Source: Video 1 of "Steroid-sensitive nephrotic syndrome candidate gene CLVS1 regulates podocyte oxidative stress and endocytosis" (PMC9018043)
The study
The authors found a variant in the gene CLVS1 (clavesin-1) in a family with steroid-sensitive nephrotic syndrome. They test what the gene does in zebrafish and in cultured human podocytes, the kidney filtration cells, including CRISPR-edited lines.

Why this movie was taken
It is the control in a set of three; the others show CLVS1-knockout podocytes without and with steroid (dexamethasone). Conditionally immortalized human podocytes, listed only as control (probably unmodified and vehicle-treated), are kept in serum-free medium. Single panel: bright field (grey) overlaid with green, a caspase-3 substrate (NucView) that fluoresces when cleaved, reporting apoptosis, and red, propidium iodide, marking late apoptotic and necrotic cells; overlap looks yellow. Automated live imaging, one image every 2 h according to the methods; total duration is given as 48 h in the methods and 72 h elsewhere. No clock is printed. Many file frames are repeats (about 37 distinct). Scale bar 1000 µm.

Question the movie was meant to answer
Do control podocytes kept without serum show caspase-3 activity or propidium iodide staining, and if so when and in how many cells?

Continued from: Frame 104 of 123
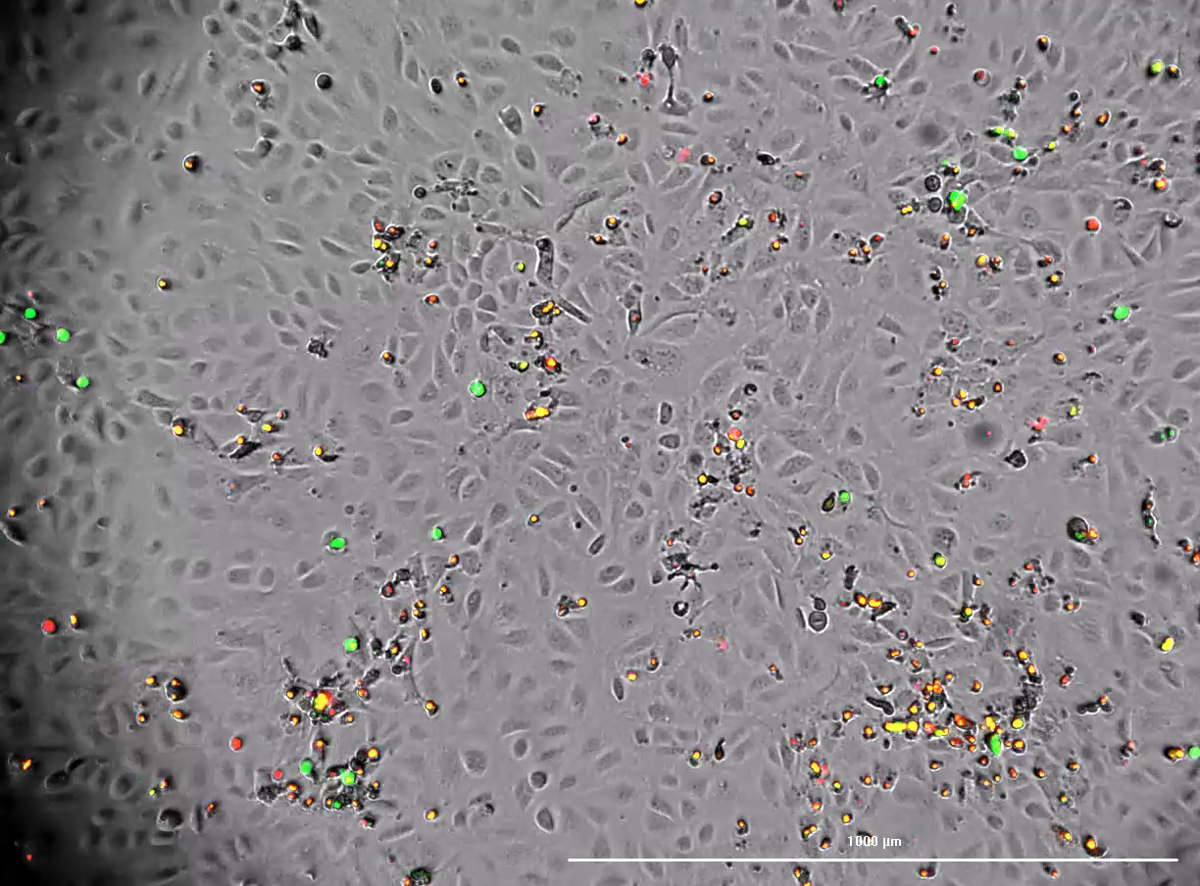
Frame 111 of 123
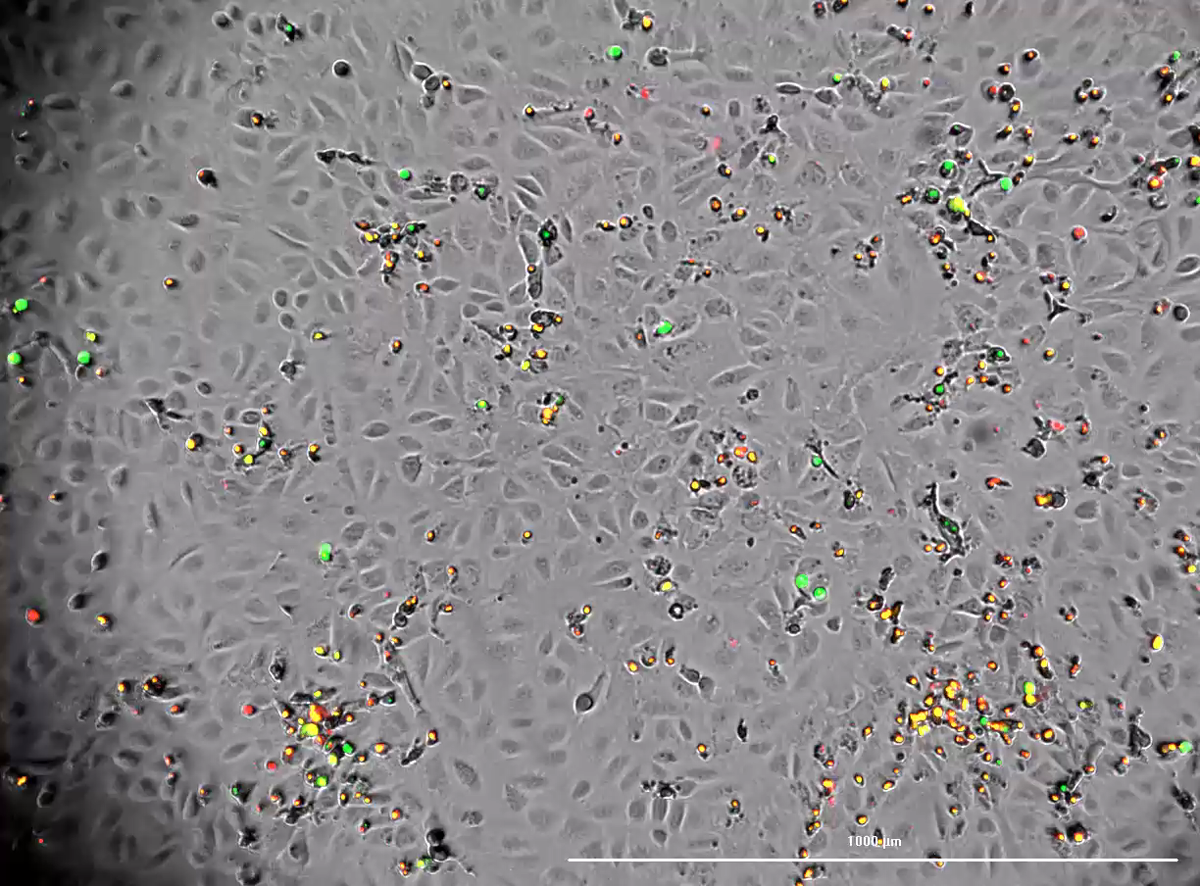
Caspase-3 activation has reached the highest level so far: about twenty-five podocytes or fragment clusters carry clear or partial NucView, up from about seventeen. The count dipped in the first image step, as several cells became permeable, then jumped in the second (together about 4 h). More cells are probably exhausting their survival reserve together.

Collapse again came first. In the right half, spread podocytes contracted into a large dark, unlabelled strand in the first step and showed faint NucView in the second. A shrivelled cell just above the centre lit up after at least one unlabelled image. Where a touching, rounded pair stood lower right of centre, one NucView body appeared, then two bright ones, perhaps daughters dying soon after division.

Membranes fail unevenly. One lower-left cell became double-positive in the first step, with two such fragments nearby in the second, while the bright body above and left of it kept NucView throughout. Dark, rounded cells beside that body disappeared without lighting up, so rounding alone does not establish death. Hundreds of podocytes remain spread and unlabelled.

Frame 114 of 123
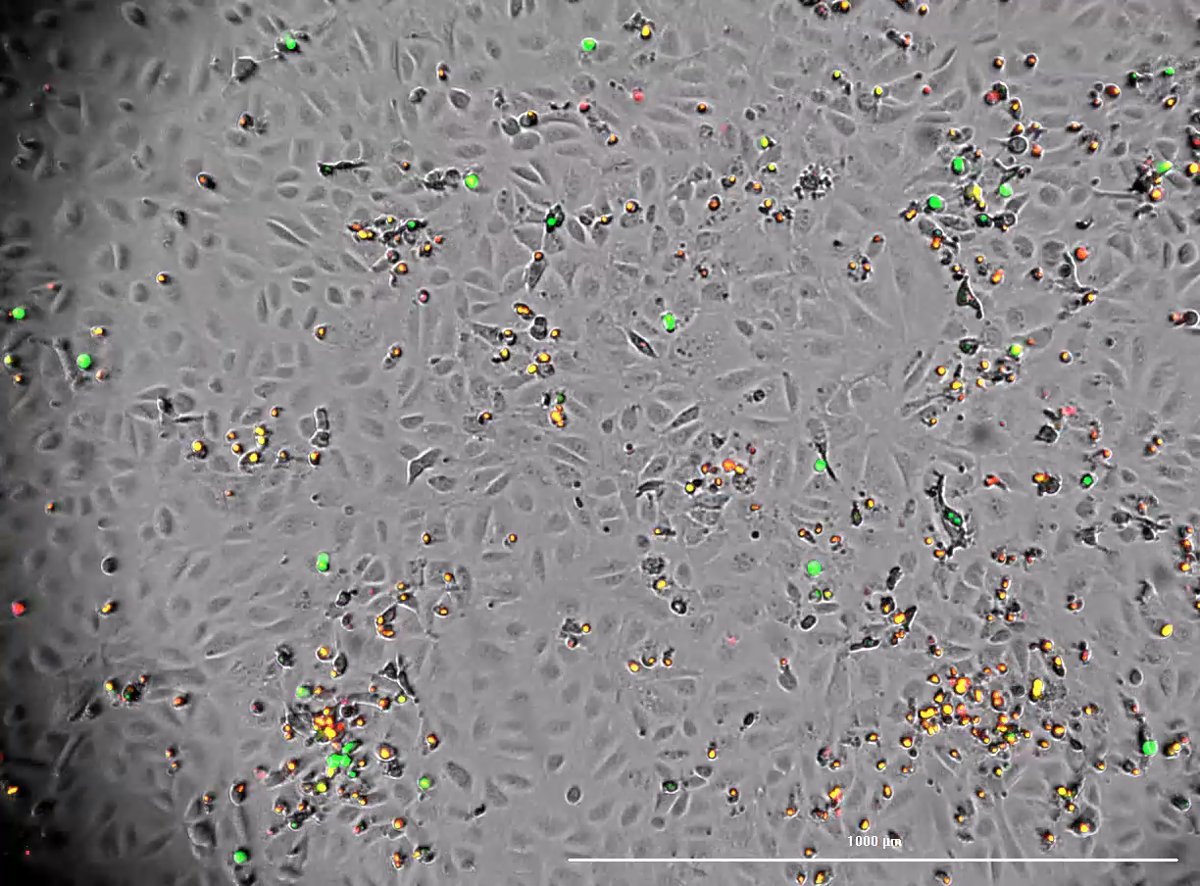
Caspase-3 activation holds near its peak over this single image step (about 2 h), with about twenty-five podocytes or fragment clusters still showing clear or partial NucView as new signals offset membrane failure. Several faintly positive cells became bright, including two in the upper-right group and clumps at the upper left, consistent with cleaved dye still building up on DNA. Dark, unlabelled clumps at the lower left and right gave way to bright NucView bodies, again placing collapse first.

Loss of membrane integrity remains uneven even between neighbours. One left-edge cell became double-positive while another stayed NucView-only. In the pair that may have been daughters, one shrank to a small, partly propidium iodide-positive remnant while the other stayed bright, so shared origin, if real, did not synchronize late death. The large contracted strand in the right half remains only faintly positive.

More cells are entering collapse: a new blebbed, unlabelled cluster appears in the upper right, and dark, contracted cells elsewhere. Hundreds of podocytes remain spread and unlabelled.

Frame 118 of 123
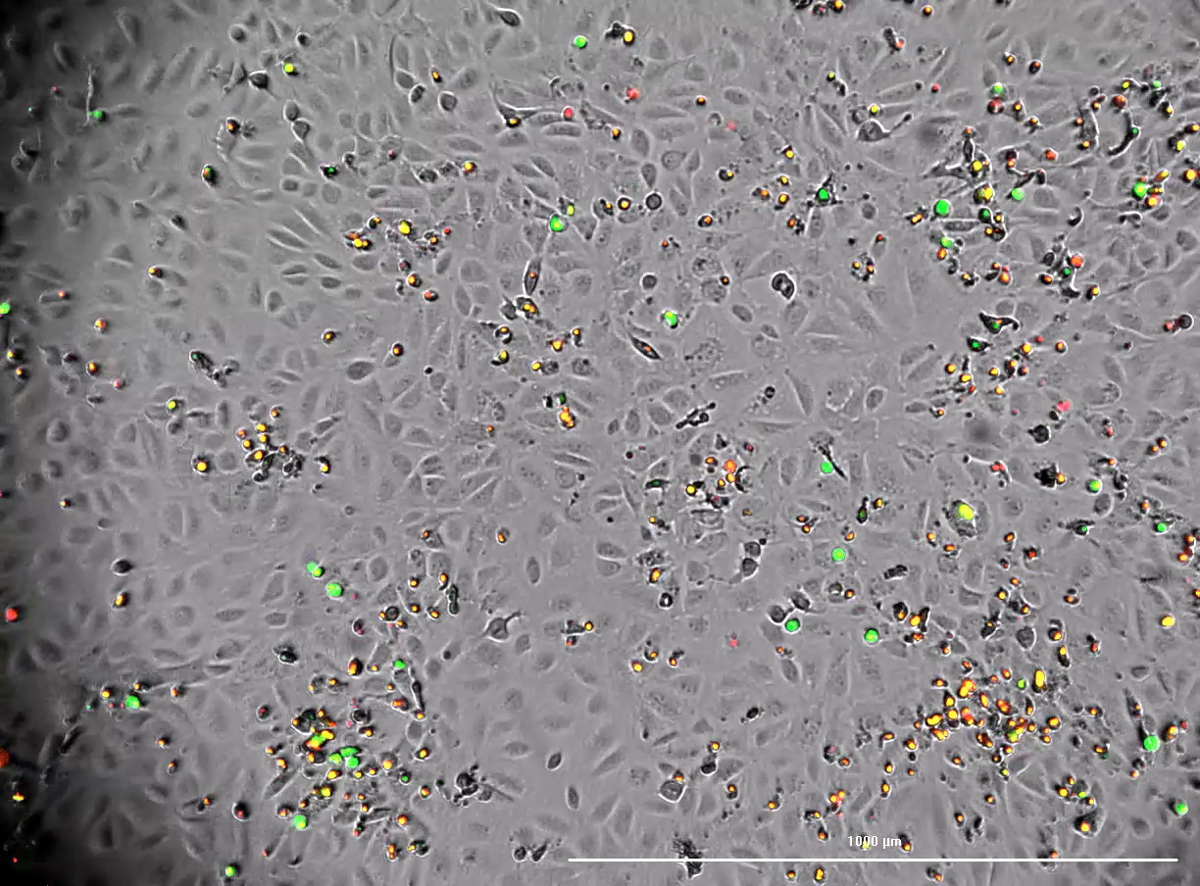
Caspase-3 activation reaches its highest level so far, with about thirty podocytes or fragment clusters mainly NucView-positive, because newly positive cells slightly outnumber those whose membranes fail within this single image step (about 2 h). The blebbed, unlabelled cluster in the upper right has contracted further and now carries NucView, again placing collapse first. Dark clumps in the lower left and lower right have also given way to bright NucView bodies.

The large strand in the right half has changed most: a pale, rounded body with a large double-positive centre now occupies its site. If it is the same cell, its membrane has failed and it has probably swollen, as in secondary necrosis after apoptosis. Several other cells have become double-positive or mostly propidium iodide-positive, including one in the upper-right group, while close neighbours retain NucView alone.

New blebbed or shrivelled, unlabelled clumps near the lower edge and centre suggest more deaths are under way. Hundreds of podocytes remain spread and unlabelled.

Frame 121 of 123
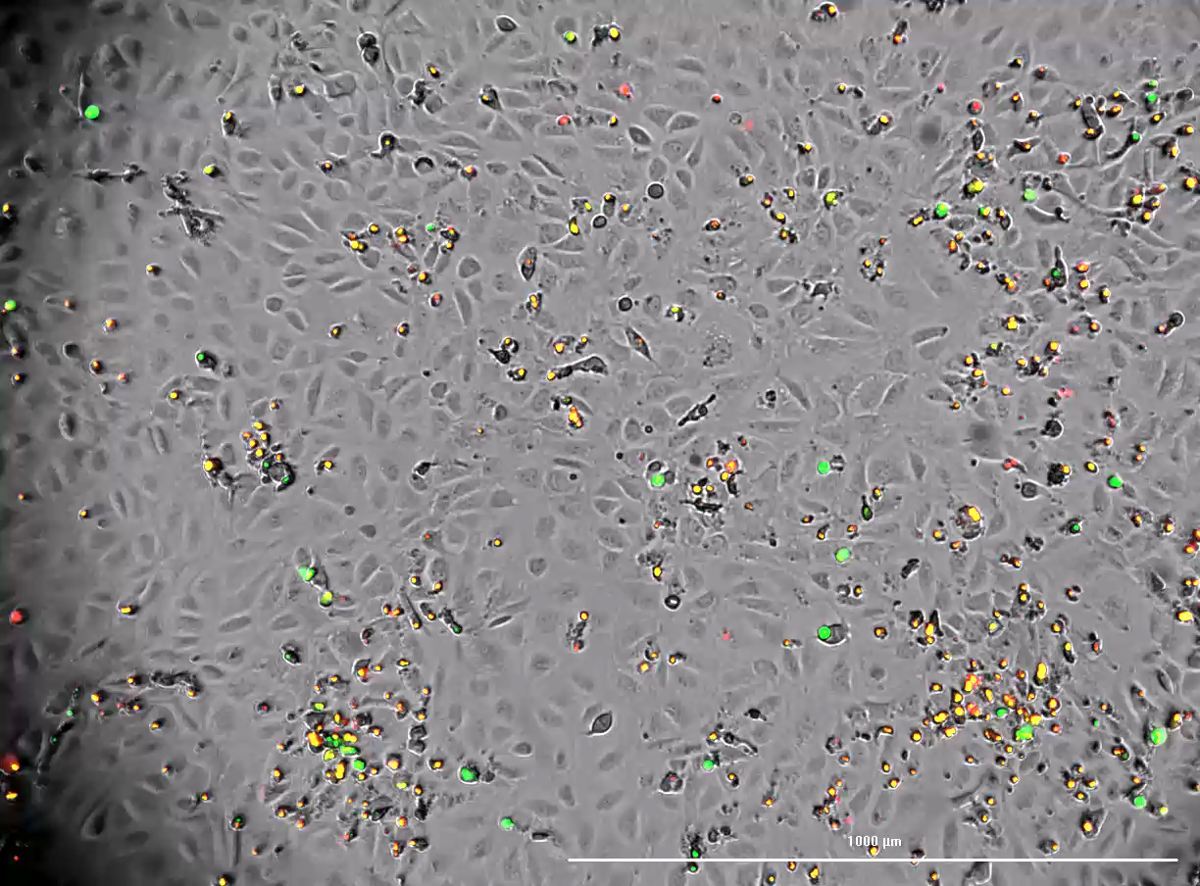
Caspase-3 activation and membrane failure nearly cancel out over this single image step (about 2 h): about twenty-eight podocytes or fragment clusters are mainly NucView-positive, slightly fewer than before. The larger change is among the dead. Double-positive bodies increased by about half while mainly propidium iodide-positive ones fell, partly because existing corpses gained NucView signal, so double-positivity now marks old corpses as well as newly permeable cells.

Two of the unlabelled clumps noted near the lower edge now contain bright NucView bodies, and a faintly positive one near the centre has brightened, so collapse again came before strong reporter. Several cells that were mainly NucView-positive, in the upper centre, upper right and right half, are now double-positive or reduced to small permeable remnants. In a neighbouring left-hand pair, one has become partly double-positive while the other keeps mainly NucView. The probably swollen right-half cell has shifted further toward propidium iodide, which supports advancing secondary necrosis.

Large, unlabelled collapsed clusters have appeared at the upper left, where death had been sparse, suggesting more cells are reaching their threshold. Control podocytes therefore die substantially without serum, yet hundreds remain spread and unlabelled.

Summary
Podocytes kept without serum probably lose survival signalling and cross their death thresholds individually. Times assume the movie's 37 distinct images at 2 h intervals (72 h; proportionally shorter if recording lasted 48 h). At the start, hundreds of spread cells were unlabelled, with two bright NucView-positive bodies and about a dozen propidium iodide spots. Activation came in waves on a rising baseline: about ten mainly NucView-positive bodies at 10 and 26 h with about three to nine between, about fourteen at 36 h, about twenty at 56 h and about twenty-four to thirty from 66 h. Dying cells typically contracted and blebbed, gained NucView, then propidium iodide as their membranes failed, often within 2–6 h but sometimes much later. Propidium iodide-positive bodies accumulated faster with time, from roughly 1.5 per hour in the first 26 h to about 7 per hour in the last 10 h. Paired rounded cells and midline bars suggest some division continued. Hundreds of spread, unlabelled cells remained, although the layer became visibly disrupted around the corpse patches.

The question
Yes: control podocytes showed both signals. A few were positive at frame 1; new labelled deaths appeared by frame 4 (about 2 h), and the NucView-then-propidium iodide order was visible by frame 11 (about 6 h). Mainly NucView-positive bodies went from two or three to about ten (frame 44), fourteen (61), nine (74), nineteen (104) and twenty-three to thirty (111–121). Propidium iodide-positive bodies, most also NucView-positive by the end, rose from about a dozen to about 300. Fragmentation, corpse persistence and detachment prevent conversion to cells killed. The movie answers presence and timing clearly, but cell number only partly. Without a serum-fed comparison, it cannot show that serum loss caused the deaths. Counted the same way, the companion fields end with about 790 labelled bodies (knockout) and 160 (steroid-treated knockout), against about 330 here, but these are single fields.

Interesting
1. Contraction and blebbing often preceded visible NucView by one or more images. Reporter lag or caspase-independent contraction could explain this. I am confident of the order, not the cause. Image every few minutes with a FRET caspase sensor, with and without a pan-caspase inhibitor.

2. Deaths concentrated in lower-left and lower-right patches (frames 74–121), finally about three times the number their area predicts, with a weaker excess at the upper right; the upper left held under a third of its share. Neighbour signals, crowding, local detachment or uneven medium could contribute. Clustering exceeds random placement; its cause is unknown. Relate it to local cell density, and transfer conditioned medium or mix labelled dying and healthy cells.

3. Early corpses became mainly propidium iodide-positive, whereas most late ones were double-positive, weakening my generalization that NucView is transient. Corpses gained NucView signal in place while their propidium iodide dimmed only slightly, and the steroid field reached a similar mix with half as many corpses, so propidium iodide depletion alone is unlikely. Cleaved dye released by dying neighbours or slow staining of corpse DNA could explain it; display scaling cannot be excluded. I am confident of the shift, not its cause. Quantify raw channels, and add already dead, unlabelled cells to a late culture to see whether they acquire NucView.

